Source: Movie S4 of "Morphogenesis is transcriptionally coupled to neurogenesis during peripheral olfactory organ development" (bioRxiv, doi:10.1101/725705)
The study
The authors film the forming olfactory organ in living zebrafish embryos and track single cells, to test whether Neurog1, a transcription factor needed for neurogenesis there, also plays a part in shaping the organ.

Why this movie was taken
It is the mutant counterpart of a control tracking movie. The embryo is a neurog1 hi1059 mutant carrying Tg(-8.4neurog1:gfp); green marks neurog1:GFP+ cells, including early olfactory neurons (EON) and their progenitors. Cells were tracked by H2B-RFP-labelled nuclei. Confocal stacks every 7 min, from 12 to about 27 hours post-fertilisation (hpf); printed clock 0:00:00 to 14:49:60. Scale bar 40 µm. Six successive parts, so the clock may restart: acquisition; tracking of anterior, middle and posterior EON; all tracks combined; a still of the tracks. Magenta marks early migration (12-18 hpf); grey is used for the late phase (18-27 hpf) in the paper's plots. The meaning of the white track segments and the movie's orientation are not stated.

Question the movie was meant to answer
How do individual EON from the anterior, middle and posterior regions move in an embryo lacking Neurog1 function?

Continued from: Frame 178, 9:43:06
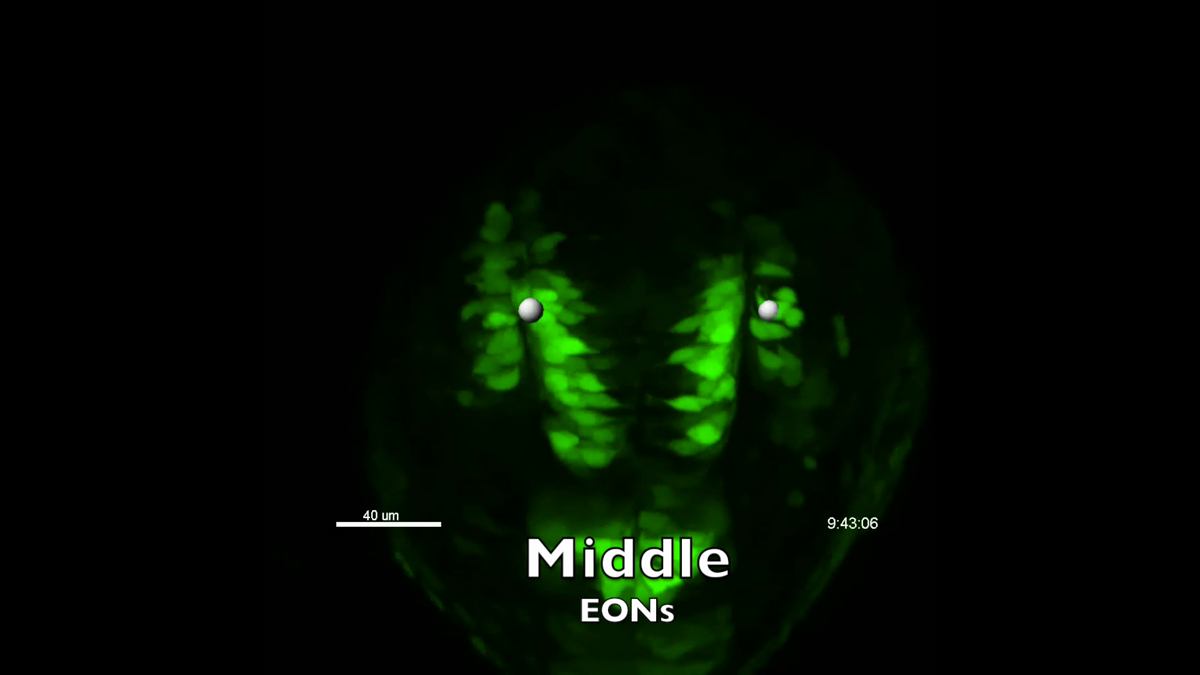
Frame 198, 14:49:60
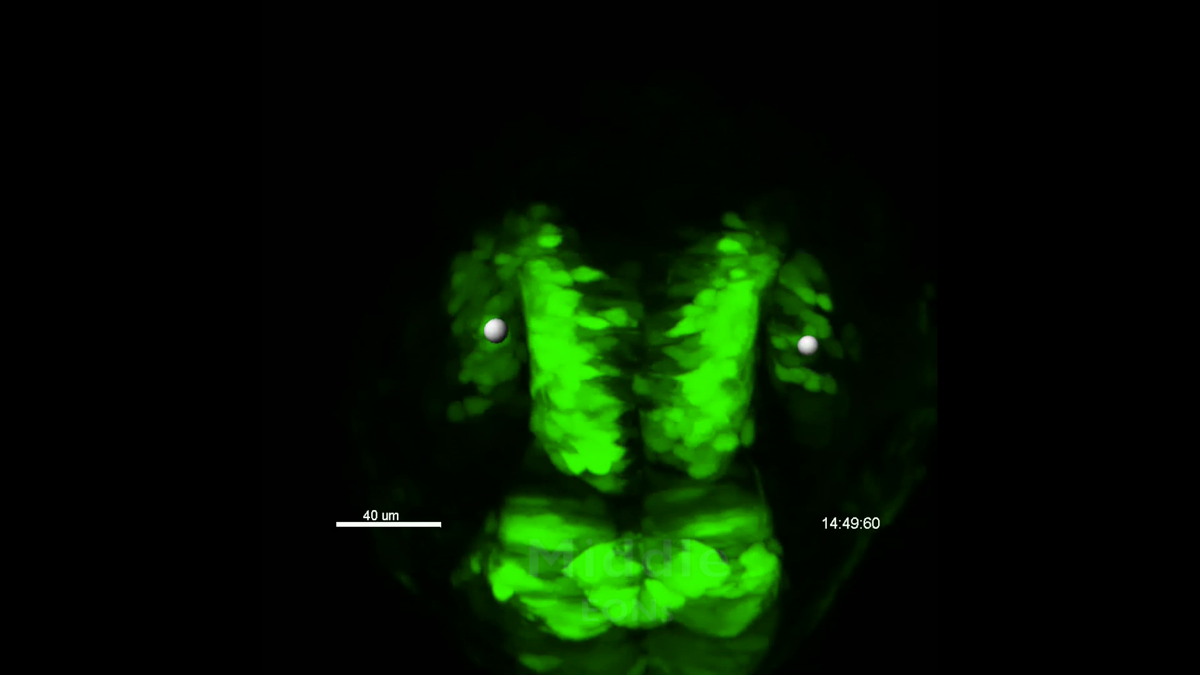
Without functional Neurog1, the middle early olfactory neurons finish entering their clusters and largely settle by about 24 hpf. Both move mainly between 10.2 and 12.3 h. One leaves the brain–placode boundary and travels about 9 µm outward and 3–4 µm backward. Its partner goes about 12 µm outward and 15 µm backward, briefly near 12 µm/h. Afterward the first only creeps outward, while the second drifts 2–3 µm forward. Their separation grows from about 91 to 120 µm, and each ends near the middle of its cluster.

The brain's outer edges spread only about 3–6 µm and its fronts do not retreat, so the cells rearrange relative to the brain. The backward travel is probably active. The outward travel may be pushed, since lateral displacement in wild-type placodes is mainly passive, probably squeezed out by converging neighbours [PMC5561127]. The burst shows that middle cells can briefly move as fast as anterior ones; their backward path is simply shorter. Their late arrival then arrest fits delayed convergence. The arrest may reflect adhesion to neighbours or loss of a guidance cue, neither visible here.

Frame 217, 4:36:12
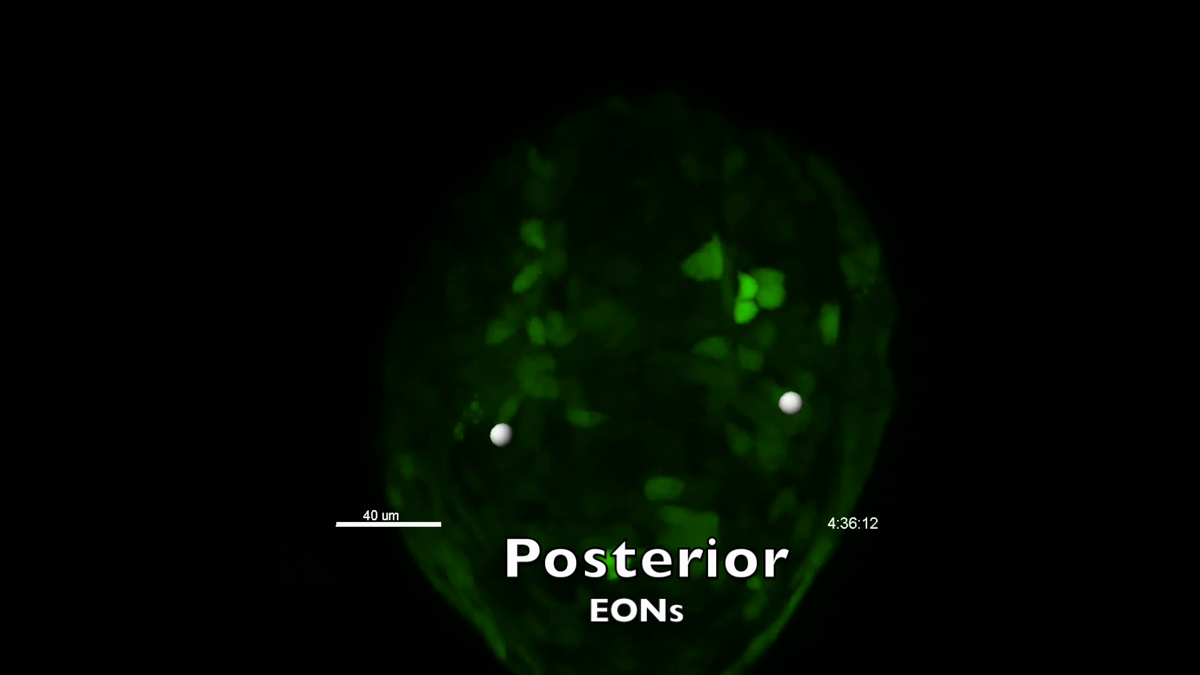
Without functional Neurog1, the posterior early olfactory neurons, or their precursors, reach the neighbourhood of the future clusters by about 15 hpf. In this replay of the same embryo, the two marked cells advance roughly 45 µm from 0.5 h, at about 20 µm/h between 1 and 2 h and half that in the next hour. They then nearly stop. Their separation widens from about 90 to 110 µm, mainly between 1 and 3 h.

The unmarked bright near-midline cells speed up and halt on much the same schedule, so shared head-tissue flow probably supplies much of this advance. For posterior cells, however, flow and convergence point the same way, so active migration cannot be separated out. The flow carried anterior cells past their destination but leaves these already lateral, just behind where the clusters will end. Posterior cells may therefore need less Neurog1-dependent guidance, though only the control can test that.

One lies over a weakly GFP+ cell from about 1.7 h; the other stays in weak tissue just behind the GFP+ file.

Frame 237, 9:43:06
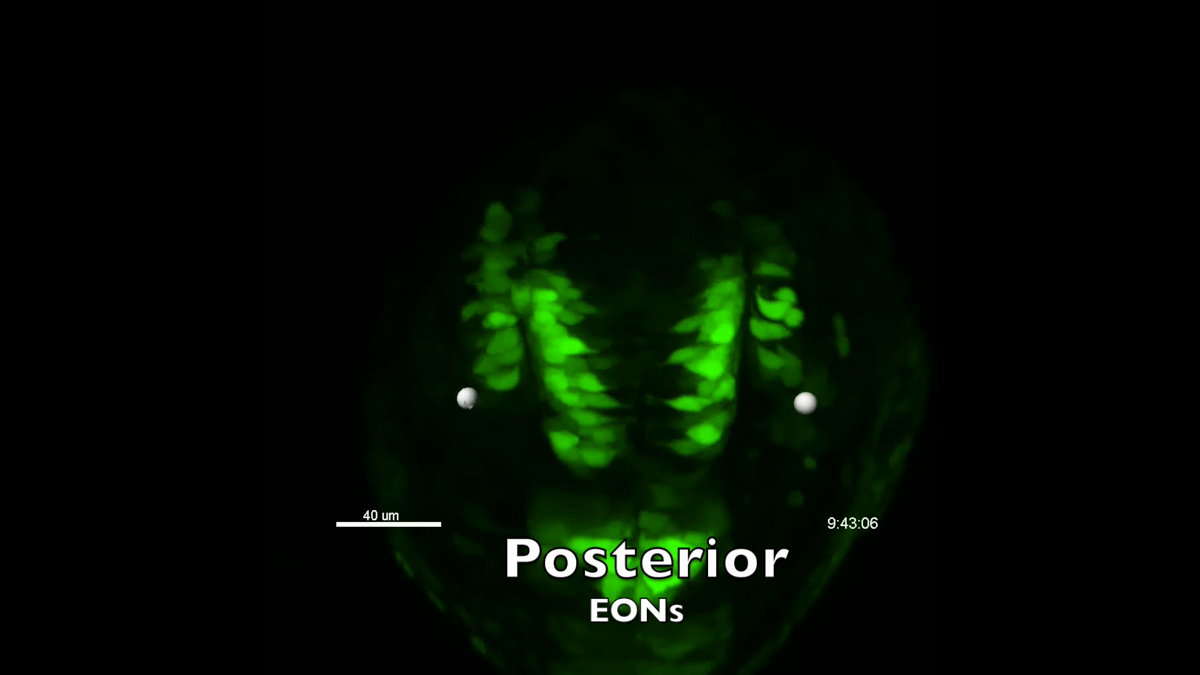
Without functional Neurog1, the posterior early olfactory neurons, or their precursors, make only short, unequal adjustments by about 21.7 hpf. One creeps roughly 14 µm forward and 13 µm outward; its forward travel ends by about 8 h, and its outward movement is quickest just before then. It then stays level along the head while its cluster's front retreats about 12 µm and the rear edge draws close to it, so anterior cells now do most of the closing. Its partner advances about 9 µm by 7.7 h, then gives it all back, for a net outward shift of about 6 µm. Neighbouring bright cluster cells retreat by a similar amount, more than the adjacent brain cells do, suggesting that the cluster moves together.

My earlier view that flow and convergence align for posterior cells fits only the first cell. Both remain just outside the rear of the GFP+ clusters, and the weak signal over the partner fades, so incorporation is incomplete. Their spread from 110 to 129 µm partly reflects brain widening.

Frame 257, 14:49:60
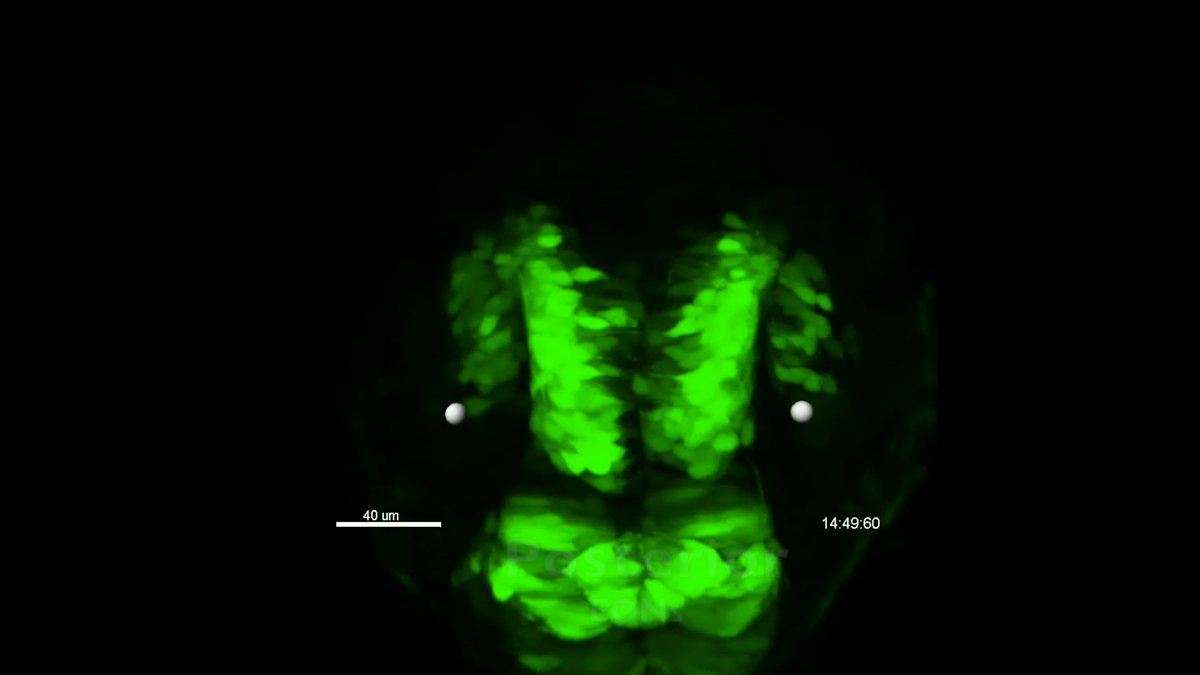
Without functional Neurog1, the posterior early olfactory neurons, or their precursors, largely hold their place at the rear of the clusters, so their convergence is essentially over by about 22 hpf. Both slip backward 6–7 µm by 12.8 h, while the rear ends of the brain columns extend back by a similar amount, so this is probably passive carriage. One then stays level and the other regains about 4 µm. Their separation dips from 129 to about 122 µm by 11.3 h, then recovers to about 132 µm as the head tissue shifts and widens.

Incorporation remains uneven. One cell ends beside a weak GFP+ cell at its cluster's tail. The other still lies behind its cluster, whose outer edge spreads past it. Neither shows clear reporter signal, although the markers hide the cell bodies.

Across the three replays, late backward travel is largest in anterior cells and smallest in posterior ones, as expected if anterior cells must correct the most displacement. Whether Neurog1 loss exaggerates this difference needs the control.

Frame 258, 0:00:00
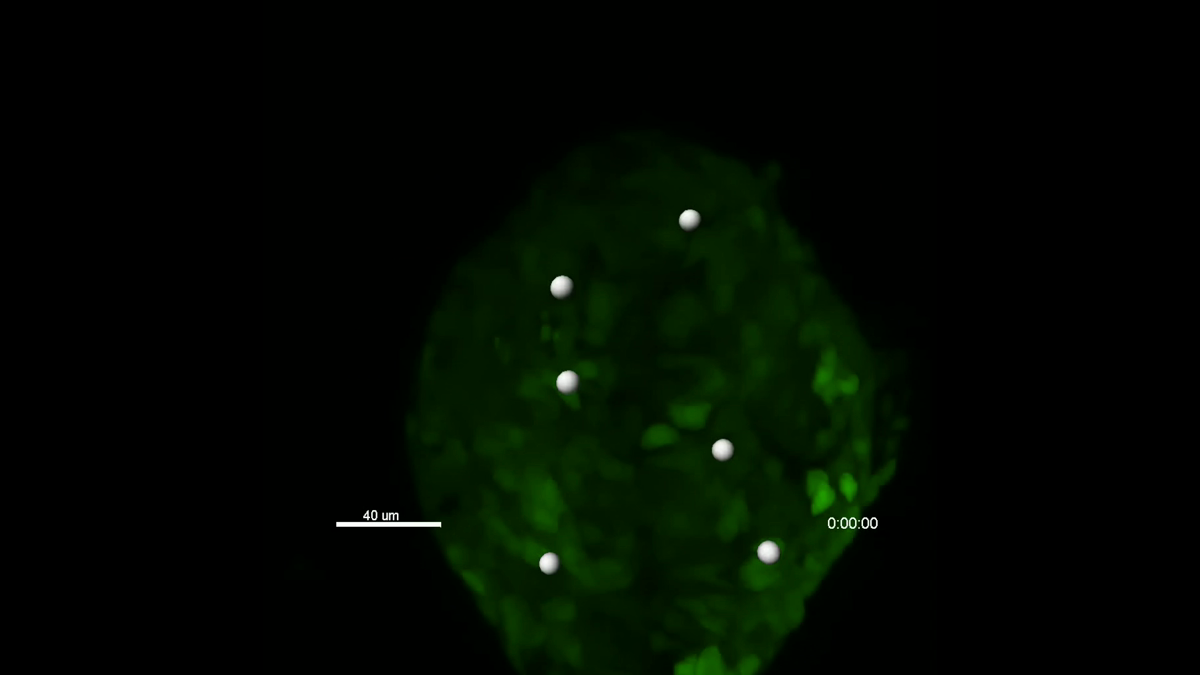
The early olfactory neurons, or their precursors, begin as two long, scattered fields at about 12 hpf, so building compact clusters requires about half this length to be lost on each side. The clock has restarted in the same mutant, now with all six tracked cells together. From anterior to posterior, they span roughly 105 µm on one side and 125 µm on the other, against final clusters of about 50–60 µm. The pairs lie about 50, 60 and 85 µm apart across the midline, probably following the curved anterior border of the neural plate. This explains why anterior cells later had most outward travel to make.

The starting spacing is uneven: one middle cell lies about 35 µm behind its anterior neighbour, the other almost 90 µm. My regional comparison was therefore too tidy, since single cells per region and side differ in starting position. Most lie in weakly expressing tissue, so neurog1 reporter activity does not yet outline the olfactory field. No new movement can be judged yet.

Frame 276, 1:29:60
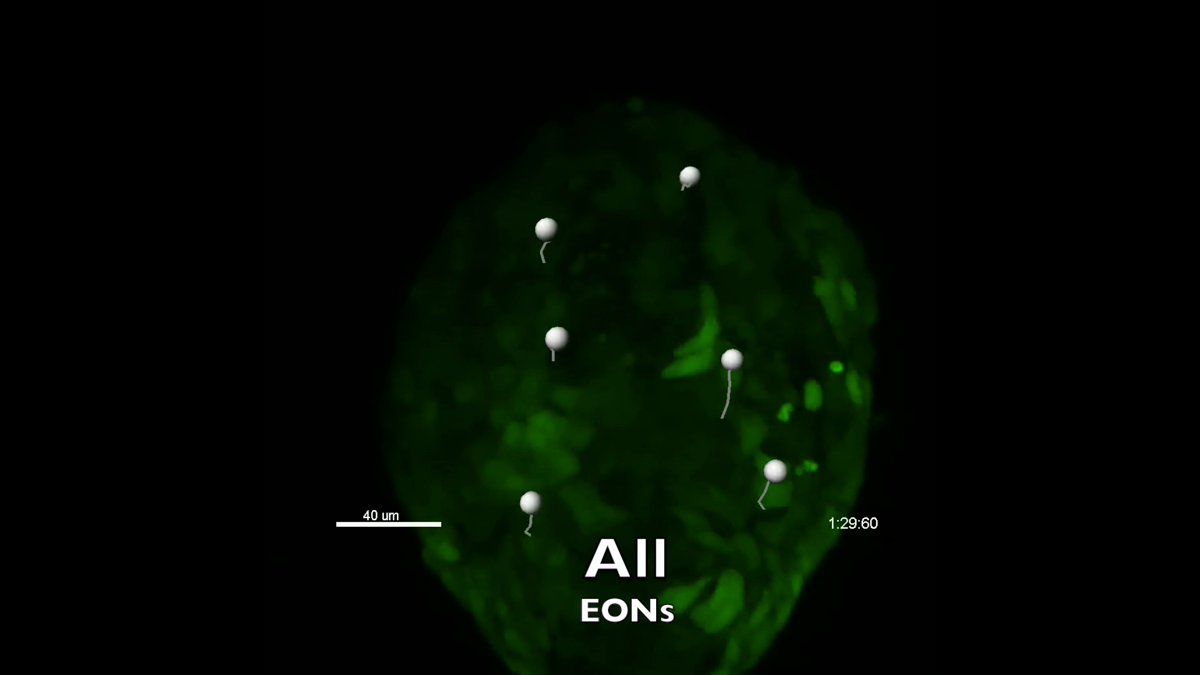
Without functional Neurog1, the early olfactory neurons, or their precursors, are swept forward together, but unevenly, so one field begins to compact by about 13.5 hpf. On that flank, the middle and posterior cells advance about 34 and 31 µm, while the anterior cell advances only about 17 µm. Their span falls from roughly 127 to 112 µm, mostly between 0:40 and 1:10. On the other side, all three cells advance 17–23 µm and the span stays near 105 µm.

Untracked GFP+ cells on the faster flank, and the near-midline pair, also advance about 30–35 µm, while the head's front edge advances only about 12 µm. The shortening therefore probably comes largely from tissue crowding up behind a slower front, rather than from guided migration. Each pair also separates by 6–9 µm as the head broadens.

My account of convergence as purely late was too simple: some early shortening occurs, but it is one-sided and not clearly active.

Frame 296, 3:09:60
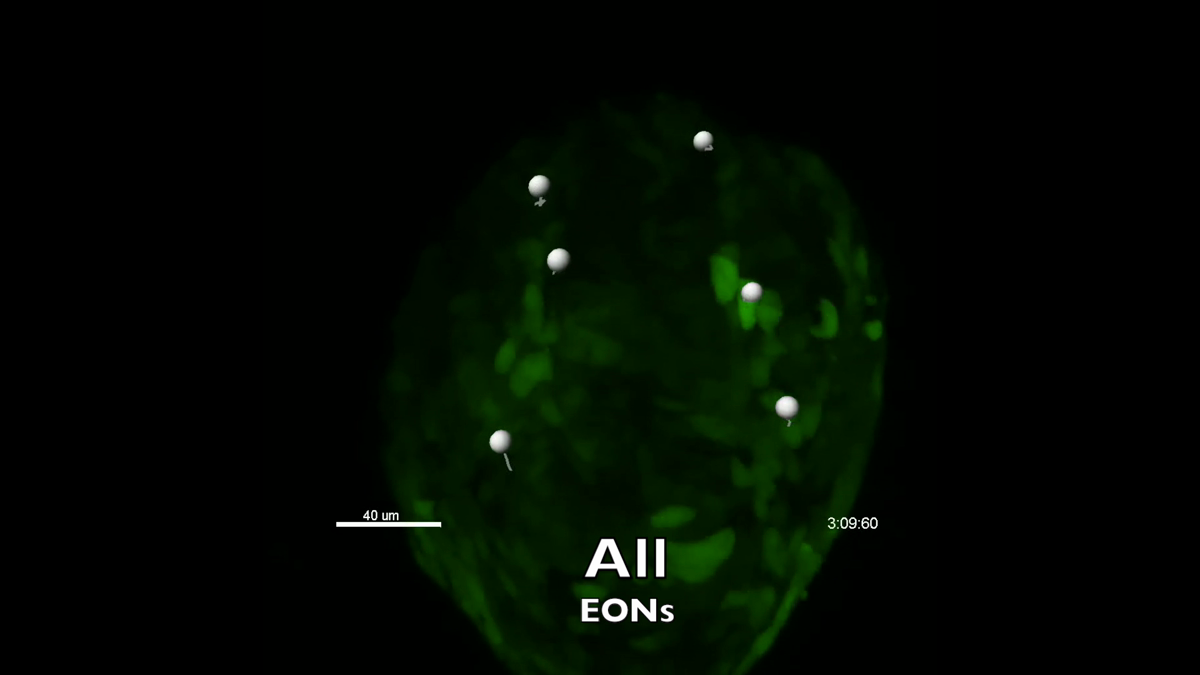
Without functional Neurog1, the early olfactory neurons, or their precursors, are still carried forward, and both fields now shorten, so the early compaction I called one-sided is not. By about 15.2 hpf their lengths along the head fall from roughly 105 to 97 µm and 112 to 102 µm. Only the anterior–middle gaps close, by about 13 µm each; the middle–posterior spacing widens slightly. Middle cells advance 26–30 µm, mostly before 2:20, posterior cells about 24 µm and anterior cells only 13–16 µm. The near-midline GFP+ cells advance about as far as the middle cells while the head's front edge barely moves, so tissue is probably still crowding up behind a slow front rather than migrating to a focus.

The posterior pair also separates from about 93 to 110 µm, mainly because one cell moves outward about 12 µm, more than the other pairs spread.

One middle nucleus travels over a GFP+ cell that brightens as it moves, so this EON itself is probably switching on the reporter, though overlap in depth cannot be excluded.

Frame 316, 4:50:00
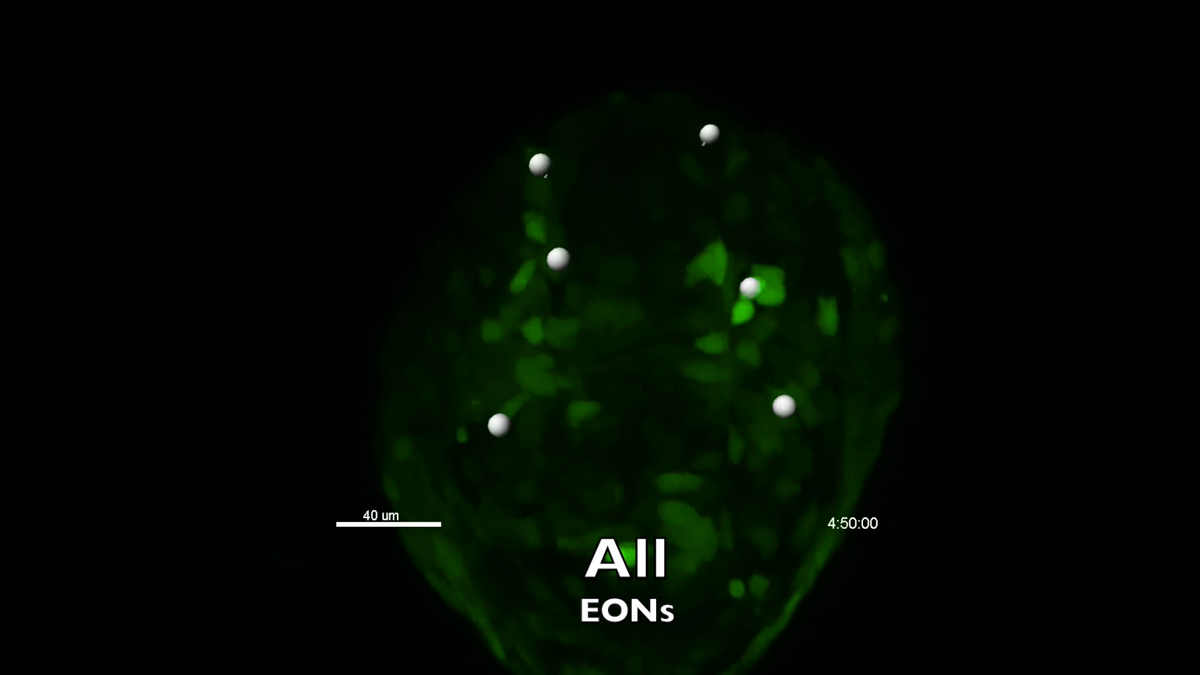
Without functional Neurog1, shared forward flow fades and early shortening stops by about 16.8 hpf. The two fields of early olfactory neurons, or their precursors, even lengthen slightly, from roughly 97 to 99 µm and 102 to 104 µm, so early crowding has not built clusters.

Cells on one flank now move independently. The middle cell advances about 5 µm until roughly 4.2 h, then slips back as far while its anterior and posterior neighbours advance about 6–8 µm. Whole-head drift cannot produce opposite motions, so local rearrangement or a first response to guidance is likely. On the other flank, the tracked cells shift only 1–4 µm.

Reporter-positive cells become more discrete, and that flank's file extends forward toward its anterior cell. Opposite, the middle nucleus stays over the brightest cell of its group while a second bright cell becomes distinct just behind it, possibly after a division. This supports reporter expression in that EON itself.

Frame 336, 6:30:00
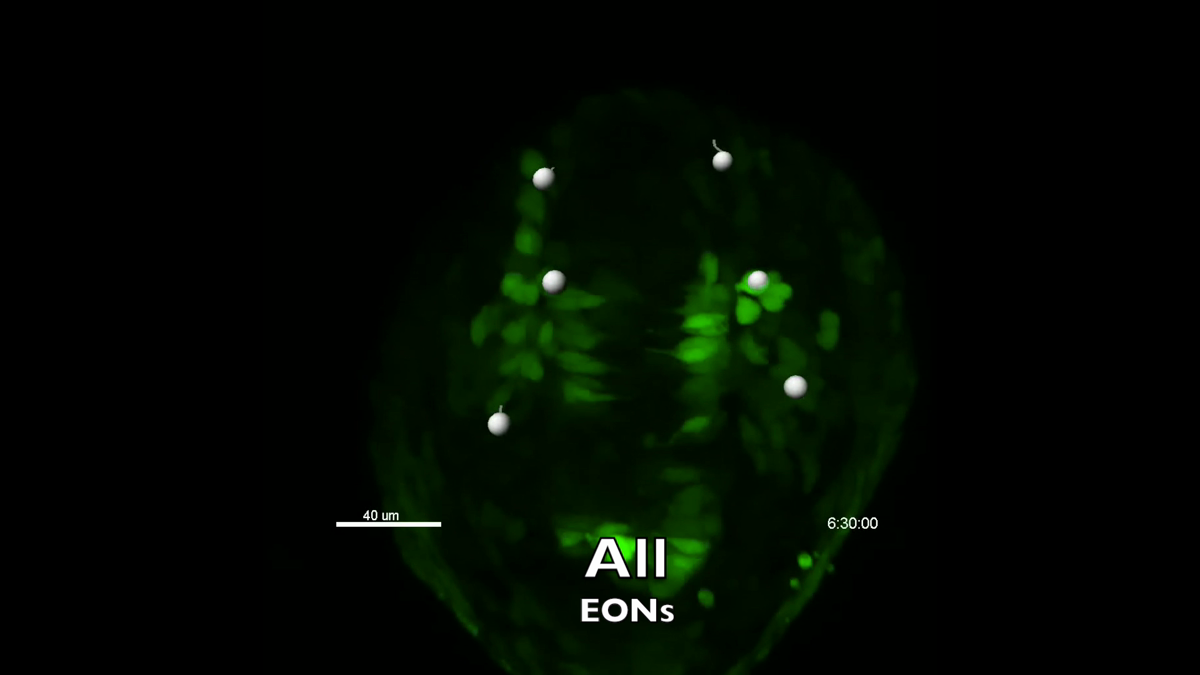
Without functional Neurog1, the early olfactory neurons, or their precursors, now converge actively. On the flank with the bright group, the anterior cell retreats about 10 µm while the posterior cell advances about 7 µm, with the middle cell shifting only about 3 µm forward. That field shortens from roughly 104 to 86 µm. Drift or shared flow cannot move cells toward each other like this, and all three also edge outward.

The starts are staggered. The posterior cell is already advancing by about 5.3 h, but its anterior partner holds until about 5.8 h, then retreats at roughly 15 µm/h. Opposite, the middle cell slips steadily back about 9 µm, the anterior cell joins mainly after 6.2 h, and the posterior cell moves forward then back for no net gain. That field shortens only to about 94 µm.

Staggered starts suggest local cues or competence rather than one embryo-wide switch. Meanwhile, tapered brain progenitors brighten on both sides without retreating, supporting olfactory-specific movement.

